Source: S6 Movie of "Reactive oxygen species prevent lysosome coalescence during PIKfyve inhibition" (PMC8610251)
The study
The authors use cultured cells, mainly RAW 264.7 mouse macrophages, to test how reactive oxygen species from different chemical sources affect lysosome size, number and dynamics when the lipid kinase PIKfyve is inhibited. Part of the work looks at the microtubule system and lysosome movement.

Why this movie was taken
It is a comparison condition in the lysosome motility experiments, with no PIKfyve inhibitor listed. RAW macrophages were treated with 10 µM nocodazole, a drug that depolymerizes microtubules, for 60 min. Lysosomes (here including late endosomes and endolysosomes) were loaded with Lucifer yellow, a fluid-phase dye taken up and chased into them; it is shown as grey-white signal on black. Live spinning disc confocal, one panel, a single mid-cell plane, every 4 s for about 3 min; the printed clock runs from 0:00:00 to 0:03:01.956. Scale bar 7 µm. Thin white lines are overlaid; they are probably tracks from the Imaris software used for tracking, but the caption does not say so. Cell outlines are not marked.

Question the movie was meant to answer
How do lysosomes move in macrophages treated with nocodazole?

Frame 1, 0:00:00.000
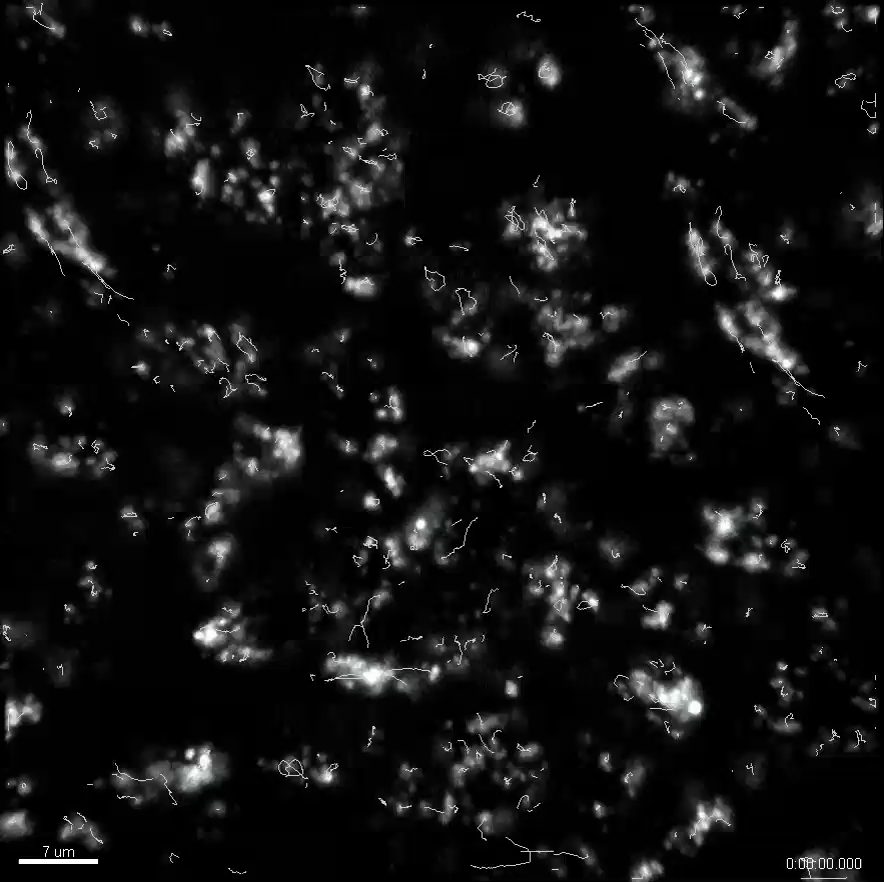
These are the lysosomes and late endosomes of many RAW macrophages, filled with Lucifer yellow that the cells drank in with fluid and passed along the endocytic pathway. The dye reports the lumen, so each cell appears as a group of bright puncta, and the dark gaps are dye-free cytoplasm, nuclei or space between cells. In macrophages generally, dynein carries lysosomes inward along microtubules and kinesins carry them outward, and these runs bring the organelles together to fuse and exchange contents. Nocodazole binds tubulin and prevents its assembly, so after 60 min most dynamic microtubules should be gone. The movie tests how much movement remains without those tracks.

The lysosomes have kept their dye and are still separate puncta or crowded clumps, some too close to resolve. They lie in irregular patches, a few elongated, with no consistent single compact cluster per cell. That scatter need not be a drug effect, because lysosomes in vehicle-treated RAW cells of the same study are also scattered, often in rings. If the overlaid lines are full-movie tracks, most lysosomes stay within a micrometre or two, while a few travel several micrometres, perhaps on surviving microtubules or with cell movement. One elongated group, and several smaller groups along the same side, recur with their tracks at the opposite side of the field at the same spacing, so I would count each once.

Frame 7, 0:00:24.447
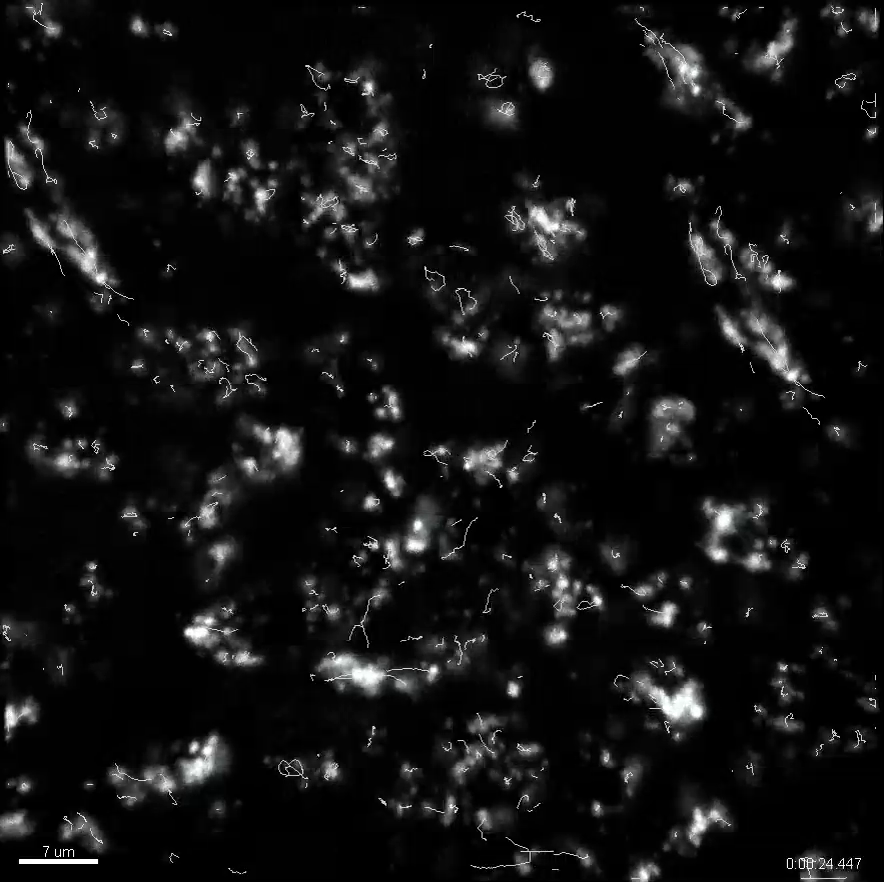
Without most of their microtubules, the lysosomes mainly jostle in place. After 24 s nearly every group is still recognisable, its puncta displaced by about a micrometre or less, and I cannot follow a clear long run. Known motor-driven lysosome runs reach several tenths of a micrometre per second or more, so a sustained one would have covered many micrometres in this time. What remains is probably thermal motion plus agitation by actin and myosin in the cytoplasm.

Some shifts are shared by a whole group: the lysosomes of one elongated cell edge along its long axis, and other groups slide in different directions, which argues against stage drift and suggests the cell or its cytoplasm is carrying them. Within crowded clumps, neighbours rearrange: one bright round lysosome now blends into its cluster. That could be contact, fusion or a shift in focus; one plane cannot decide. The overlaid lines are nearly unchanged, supporting full-movie tracks, so the longer ones cannot be assigned to this interval.

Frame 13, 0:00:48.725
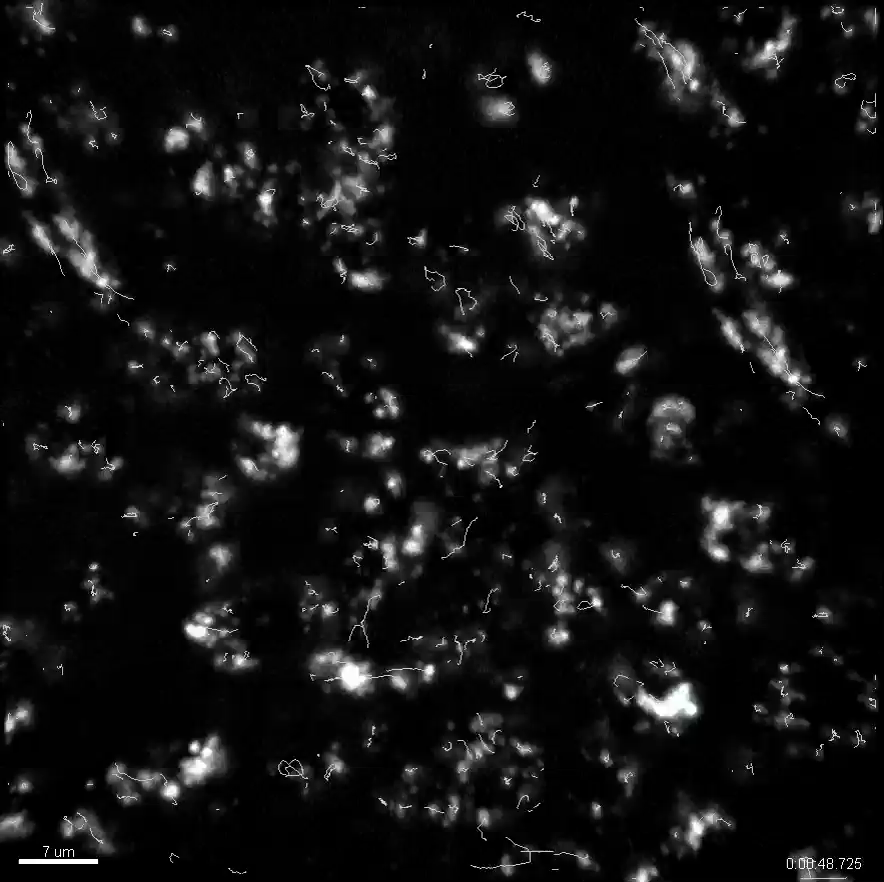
The lysosomes stay confined for a second interval, and the main change is rearrangement within the clumps. In one elongated group, the brightest lysosomes gather over several frames into a compact round mass whose centre shifts about a micrometre, averaging roughly 0.05 µm/s. That is far below typical motor-driven runs, so slow actomyosin flow or a change in cell shape probably carries it, although a motor on a short surviving microtubule could also move it in brief steps. Another crowded clump tightens and brightens too.

Lucifer yellow reports the lumen, so these gains could come from lysosomes packing together, fusing, or rising into the plane. Nearby, a stacked pair dims but stays two bodies, more like a focus change than loss of dye. Most other groups keep their layout, so local crowding is changing without any visible general gathering toward a cell centre.

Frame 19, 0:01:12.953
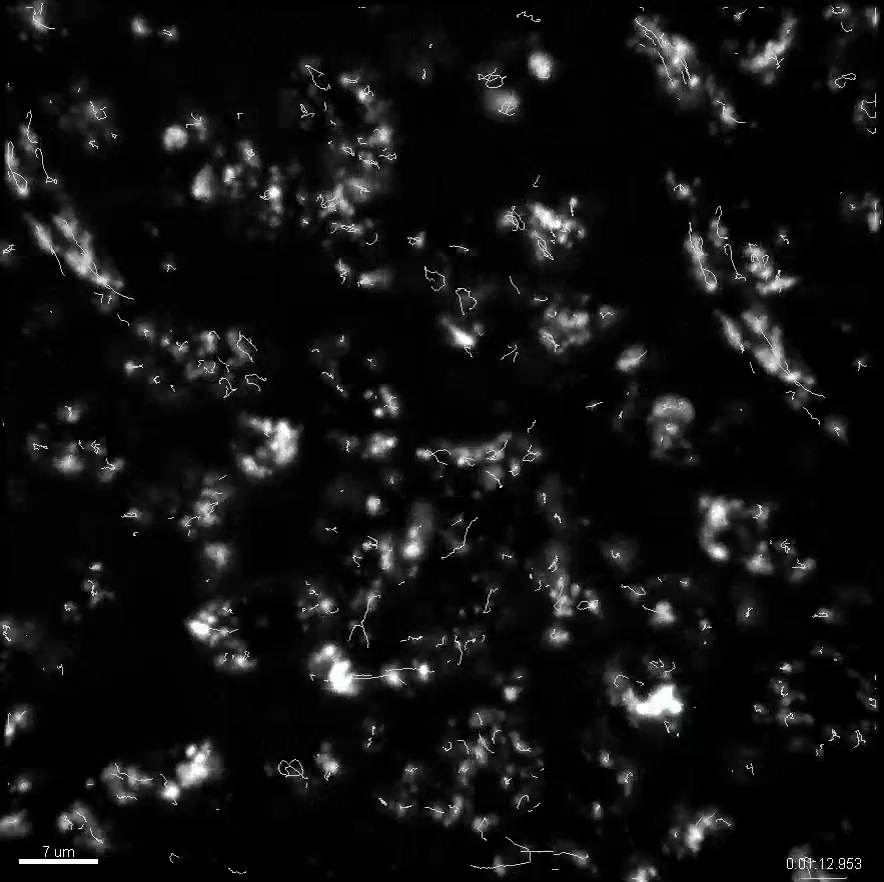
The lysosomes are still mostly held in place, but two of the brightest clumps creep steadily while their neighbours stay nearly still. The largest clump moves about 1.2 µm in 24 s, roughly 0.05 µm/s, its bright marginal lysosome shifting just as far, and dimmer lysosomes at its leading side become more distinct. Such slow, directed travel of many organelles together is hard to get from thermal motion alone. It fits actomyosin-driven cytoplasmic flow or a change in cell shape, though motors on surviving microtubules remain possible.

The round mass described last time moves on by about a micrometre and becomes lobed, next to a brightening companion. That favours reversible packing over complete fusion, although saturation hides its internal boundaries. Smaller lysosomes trailing it shift the same way but only about half as far, so this cell's contents are moving unevenly. Groups elsewhere barely move or shift differently, which again argues against stage drift. I still see no clear long, fast run by a single lysosome.

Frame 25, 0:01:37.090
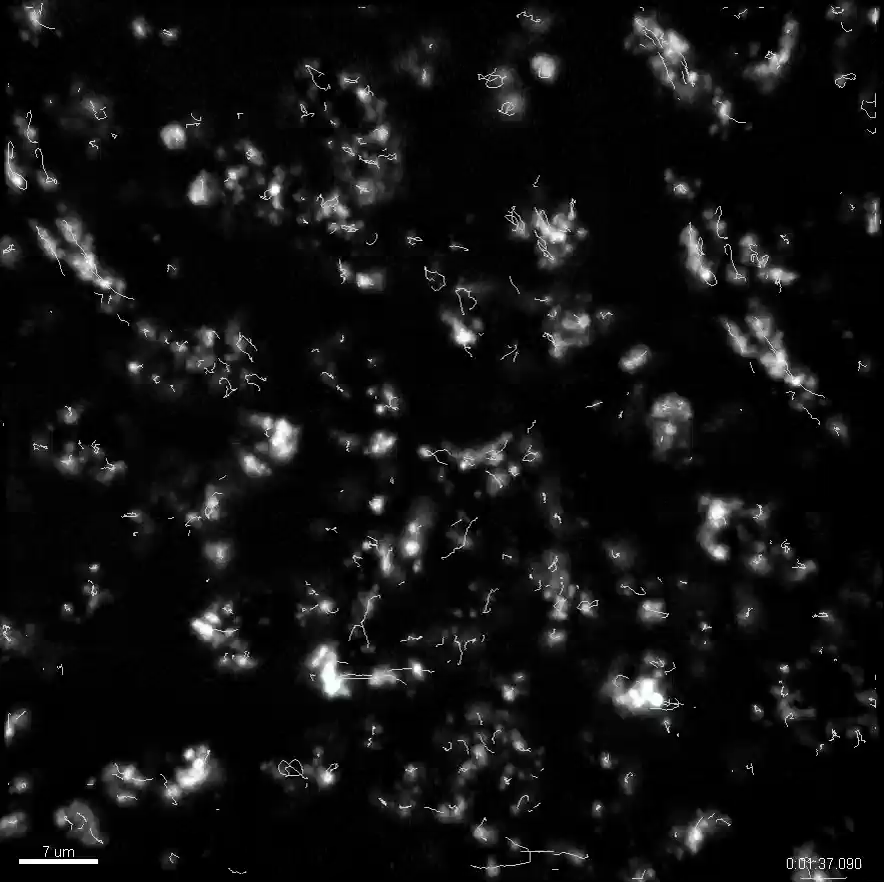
Lysosome movement is still slow and local, with whole clumps creeping and loosening while no lysosome makes a clear long run. The largest clump shifts gradually by a little over a micrometre, about 0.06 µm/s, and several round bodies can now be told apart inside it. It therefore probably holds separate lysosomes pressed together, not one fused organelle, although fusion within parts of it remains possible.

The lobed mass beside its brightening companion moves slightly less than a micrometre and becomes more elongated. The first lysosome trailing it, blurred here, no longer lags and shifts at least as far, while the one behind moves about 0.6 µm. The cell's contents are therefore still moving at unequal speeds, as expected of an uneven flow or contraction of the cytoplasm, though tethering to the mass could do the same.

Another tight, curved clump opens into a large bright part and a smaller one. Contacts made in these crowds can evidently loosen. Most other groups keep their layout, so nocodazole-treated cells still show agitation and slow collective drift.

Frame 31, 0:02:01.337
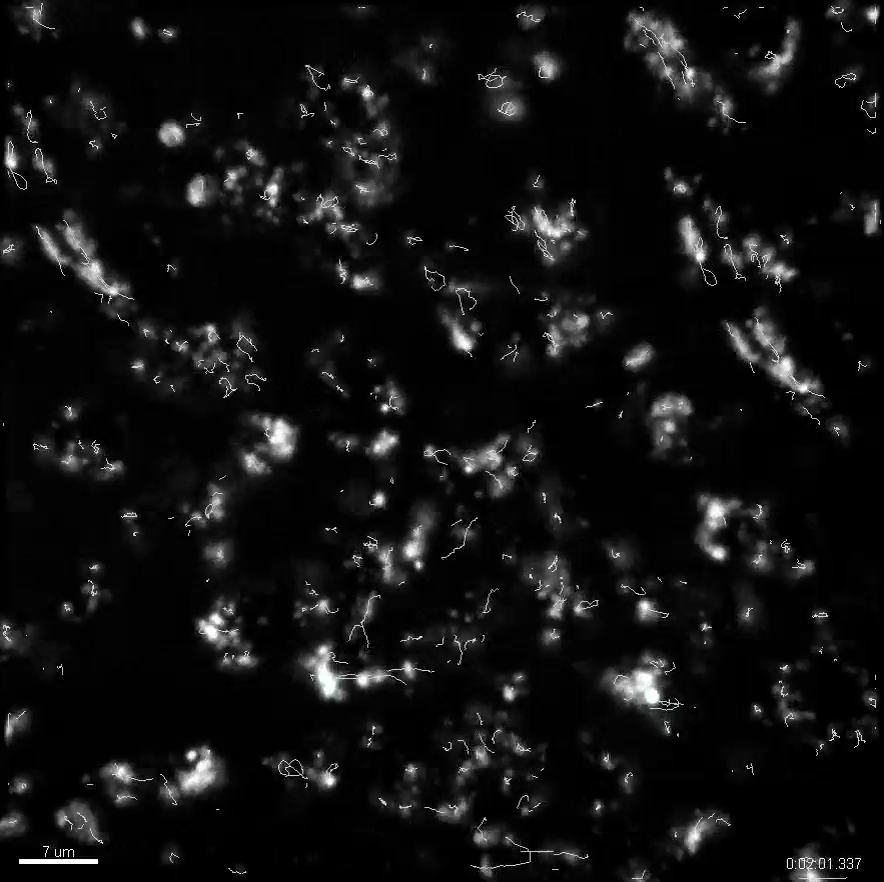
Uneven flow or contraction is probably still moving these lysosomes, because in one cell they converge clearly. The lobed mass hardly advances, while the first lysosome trailing it closes in by about 1.4 µm (roughly 0.06 µm/s) and the one behind follows about half as far. Simple translation of the whole cell would keep their spacing. Local actomyosin contraction, tethering to the mass or slow pulling by a motor on a remaining microtubule could each narrow it.

The largest clump no longer advances steadily; it loosens, and a bright round lysosome stands out at its margin, further evidence of separate bodies packed together. In the repeated elongated group, the lysosomes keep to two roughly parallel rows about 2 µm apart, an arrangement present earlier and now better separated. Beside it, one bright lysosome travels about 1.7 µm, near 0.07 µm/s, along a looped track. It moves in small, even steps and is slow for sustained motor transport.

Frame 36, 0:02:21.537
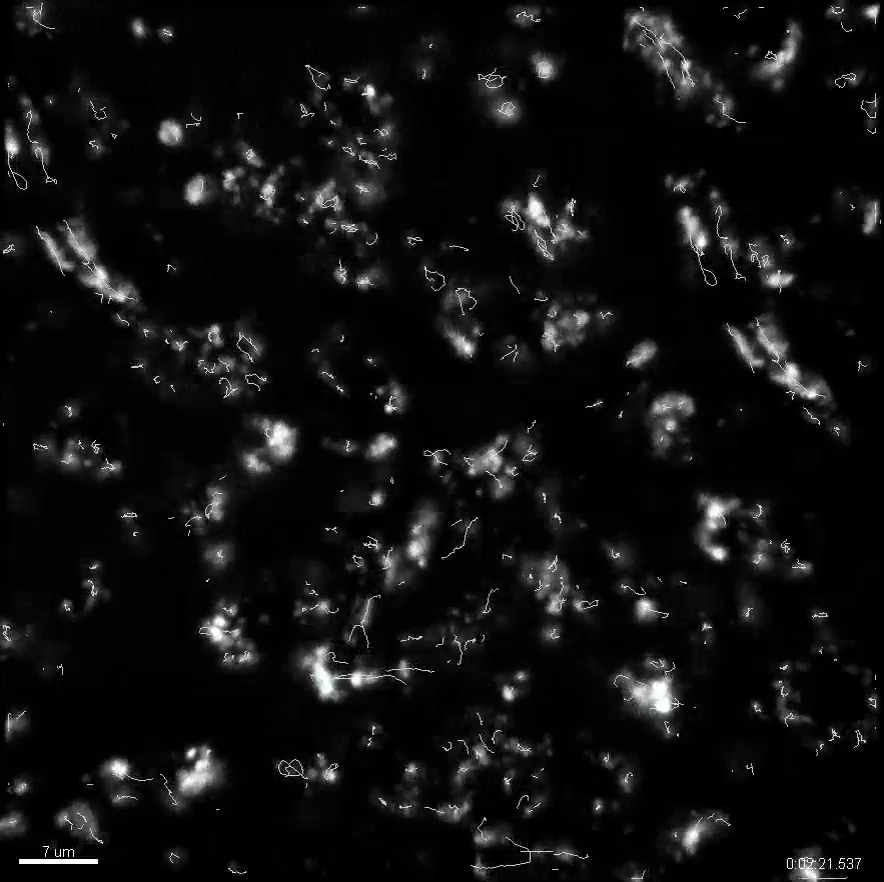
Slow, uneven forces are still moving lysosomes in the same cells, with no clear long, fast run to suggest sustained microtubule transport. The first lysosome trailing the lobed mass closes in by another 0.6 µm or so (about 0.03 µm/s), and the one behind moves about 0.4 µm, while the mass stays almost still. This persistent convergence favours local actomyosin flow or tethering over random jostling, but does not exclude slow motor pulling.

The largest clump now reverses, moving about 1.4 µm back toward where it came from (roughly 0.07 µm/s), and its bright round lysosome goes with it. A reversal by the whole clump suggests contraction and relaxation, or elastic recoil, of the cytoplasm around it. The lysosome on the looped track continues by about 1.2 µm at an unchanged, slow pace. In the repeated elongated group, a bright body slides a little under a micrometre along the cell's axis while the two rows persist. Elsewhere, a compact bright body appears at one side of a loose cluster, through packing, fusion or a rise into focus. Most other lysosomes only jostle in place.

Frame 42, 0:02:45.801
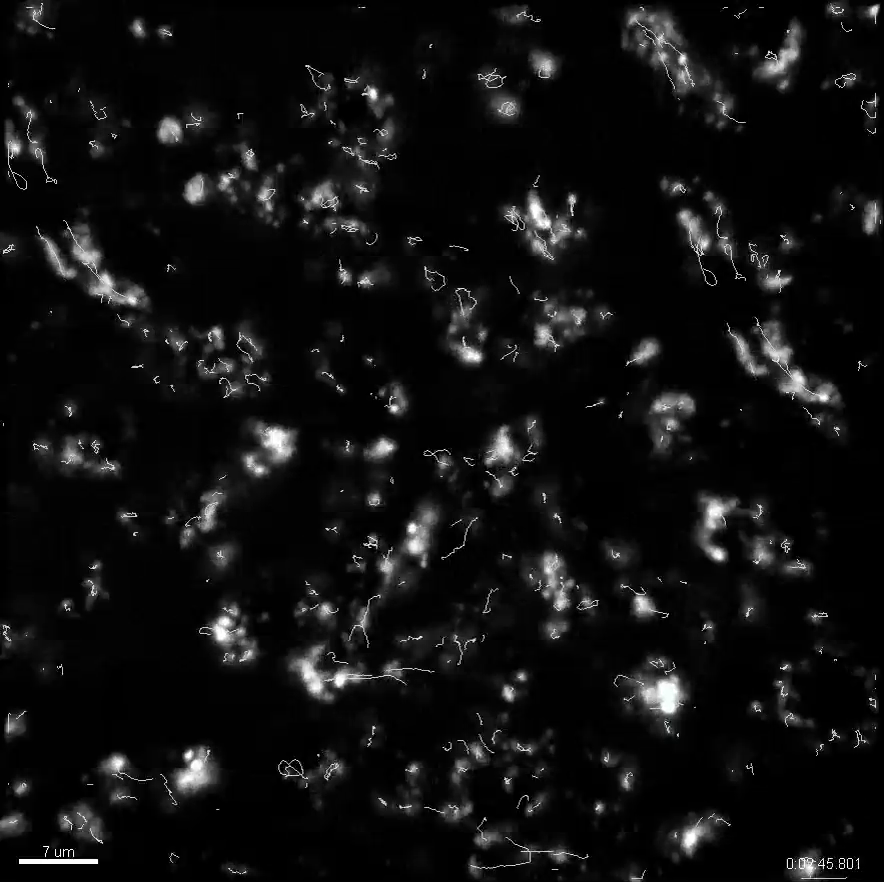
The same cell's lysosomes continue to be drawn along one axis, but the lobed mass they approach is now loosening. It spreads into several round bodies and shifts away by nearly a micrometre, while the first trailing lysosome advances about 1.4 µm (roughly 0.06 µm/s) and the one behind about 1 µm. The gap therefore narrows only slightly, which fits shared cytoplasmic flow or contraction carrying all of them at unequal speeds. The loosening also supports the earlier reading that the mass was largely packed, separate lysosomes.

The largest clump continues its return by about 0.7 µm, more slowly than before, while its brightest part rounds up; saturation prevents telling packing from fusion. A central cluster gathers into a more compact bright core, and in the elongated group below it two round lysosomes become distinct, by separating or coming into focus. Crowding thus tightens and loosens in different cells at once, still without a clear long, fast run.

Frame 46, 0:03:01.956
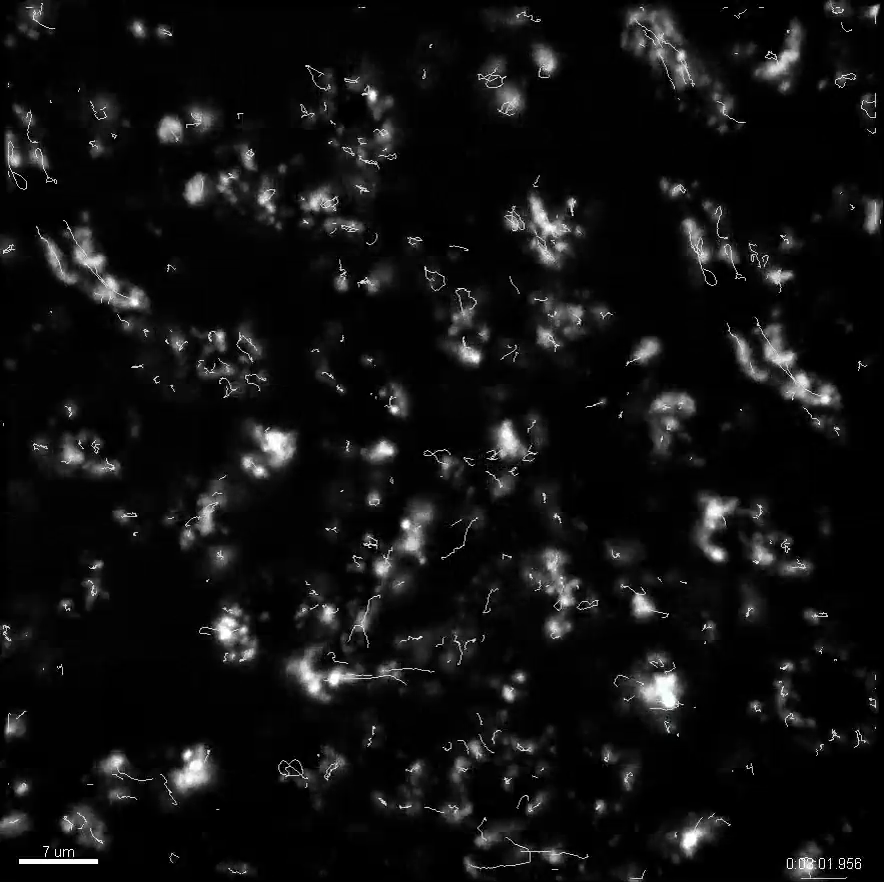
By the end of the movie, slow creep and repacking still account for nearly all the lysosome movement I can see. In the converging cell, the first trailing lysosome moves about half a micrometre closer and sits almost against the loosened mass, which barely shifts. It now lies near one end of long overlaid lines, so this persistent slow drift can explain a path of several micrometres without any fast run. That weakens my first suggestion of surviving microtubules for this cell, though slow motor pulling remains possible.

Elsewhere, a bright upright body breaks up into several puncta and spreads, while the central cluster's core grows larger and brighter. Packing, fusion or focus could each explain that core. The largest clump has nearly stopped, shifting only about half a micrometre with little change in shape.

Nocodazole-treated lysosomes are therefore not frozen, but they mostly jostle locally or move in groups. How much motility the drug removed needs the untreated movie.

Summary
Macrophage lysosomes normally spread, gather and meet partly through dynein- and kinesin-driven runs along microtubules. After 60 min of nocodazole, the Lucifer yellow-filled lysosomes stayed in recognisable groups for three minutes and mostly jostled within a micrometre or two. From 0:24 to 0:48, lysosomes in one elongated group packed into a bright mass. In that cell, a trailing lysosome then crept more than 5 µm, at about 0.03–0.06 µm/s, and almost met the mass by 3:01. By then the mass had loosened, so it was at least partly separate lysosomes packed together. The largest clump moved about 2.5 µm one way between 0:48 and 1:37, then about 2 µm back between 2:01 and 2:46. Elsewhere, lysosomes in a second elongated group kept to two rows from 0:24 on, and a central cluster gained a bright core between 2:21 and 3:01. Actomyosin flow or changing cell shape probably drove the slow group movement. In other cells, losing microtubules itself raises contractility by activating RhoA (PMC2705188). Neither actin nor microtubules are visible here.

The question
In nocodazole-treated macrophages, most lysosomes jostle locally, while some creep slowly, often in groups, and repack. The fastest sustained single movement was about 0.1 µm/s, by a faint lysosome that covered roughly 2.5 µm from about 2:05 to 2:30. Directed lysosome runs have a median near 0.6 µm/s in other work (PMC3908945), and I saw none. The movie answers partly. Comparing 0:00, 0:48, 1:37, 2:21 and 3:01 shows most groups holding their places, and 1:13–3:01 shows the slow convergence.

Two vehicle-treated RAW movies from the same study help. Tracked the same way, their lysosomes made somewhat larger 4 s steps (median 0.022–0.026 against 0.017 µm/s here) and a few short directed runs near 0.15–0.3 µm/s, where none passed the same test here. Net displacement over 24 s was similar (0.32–0.40 against 0.33 µm), and neighbours moved together more under nocodazole. The drug therefore seems to remove short runs but leave slow, shared drift. The difference is modest, from single movies with different lysosome density and compression. Runs of a few seconds or out of the plane could be missed, and groups displayed twice should be counted once. The movie cannot show that microtubule loss was complete.

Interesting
1. The largest clump reverses direction (0:48, 1:37, 2:21, 2:46). Local contraction and relaxation, or elastic tethering, could do this. Confidence in the reversal is fairly high, because one bright round lysosome in the clump also reverses, but its cause is unknown. Image an actin reporter alongside lysosomes, then add blebbistatin or latrunculin. A tubulin label would reveal surviving microtubules.

2. An irregular group at the end of a patch of small lysosomes becomes a compact round body about 2 µm across by 0:48, smooth by 1:37, and stays so to 3:01. This could be fusion and swelling without PIKfyve inhibition, tight packing or a focus change. Confidence in fusion is low, and vehicle-treated cells also hold round bodies about this size. Z-stacks with a LAMP1 membrane marker, or mixing of two lumenal dyes, would decide.

3. One cell's lysosomes keep a curved arrangement around a dye-free centre of roughly 2 µm from 0:48 to 3:01. They may be docked around a vacuole or phagosome, or confined by cytoskeleton. The arrangement is fairly clear, its cause uncertain. Membrane, nuclear and actin labels would identify the centre.

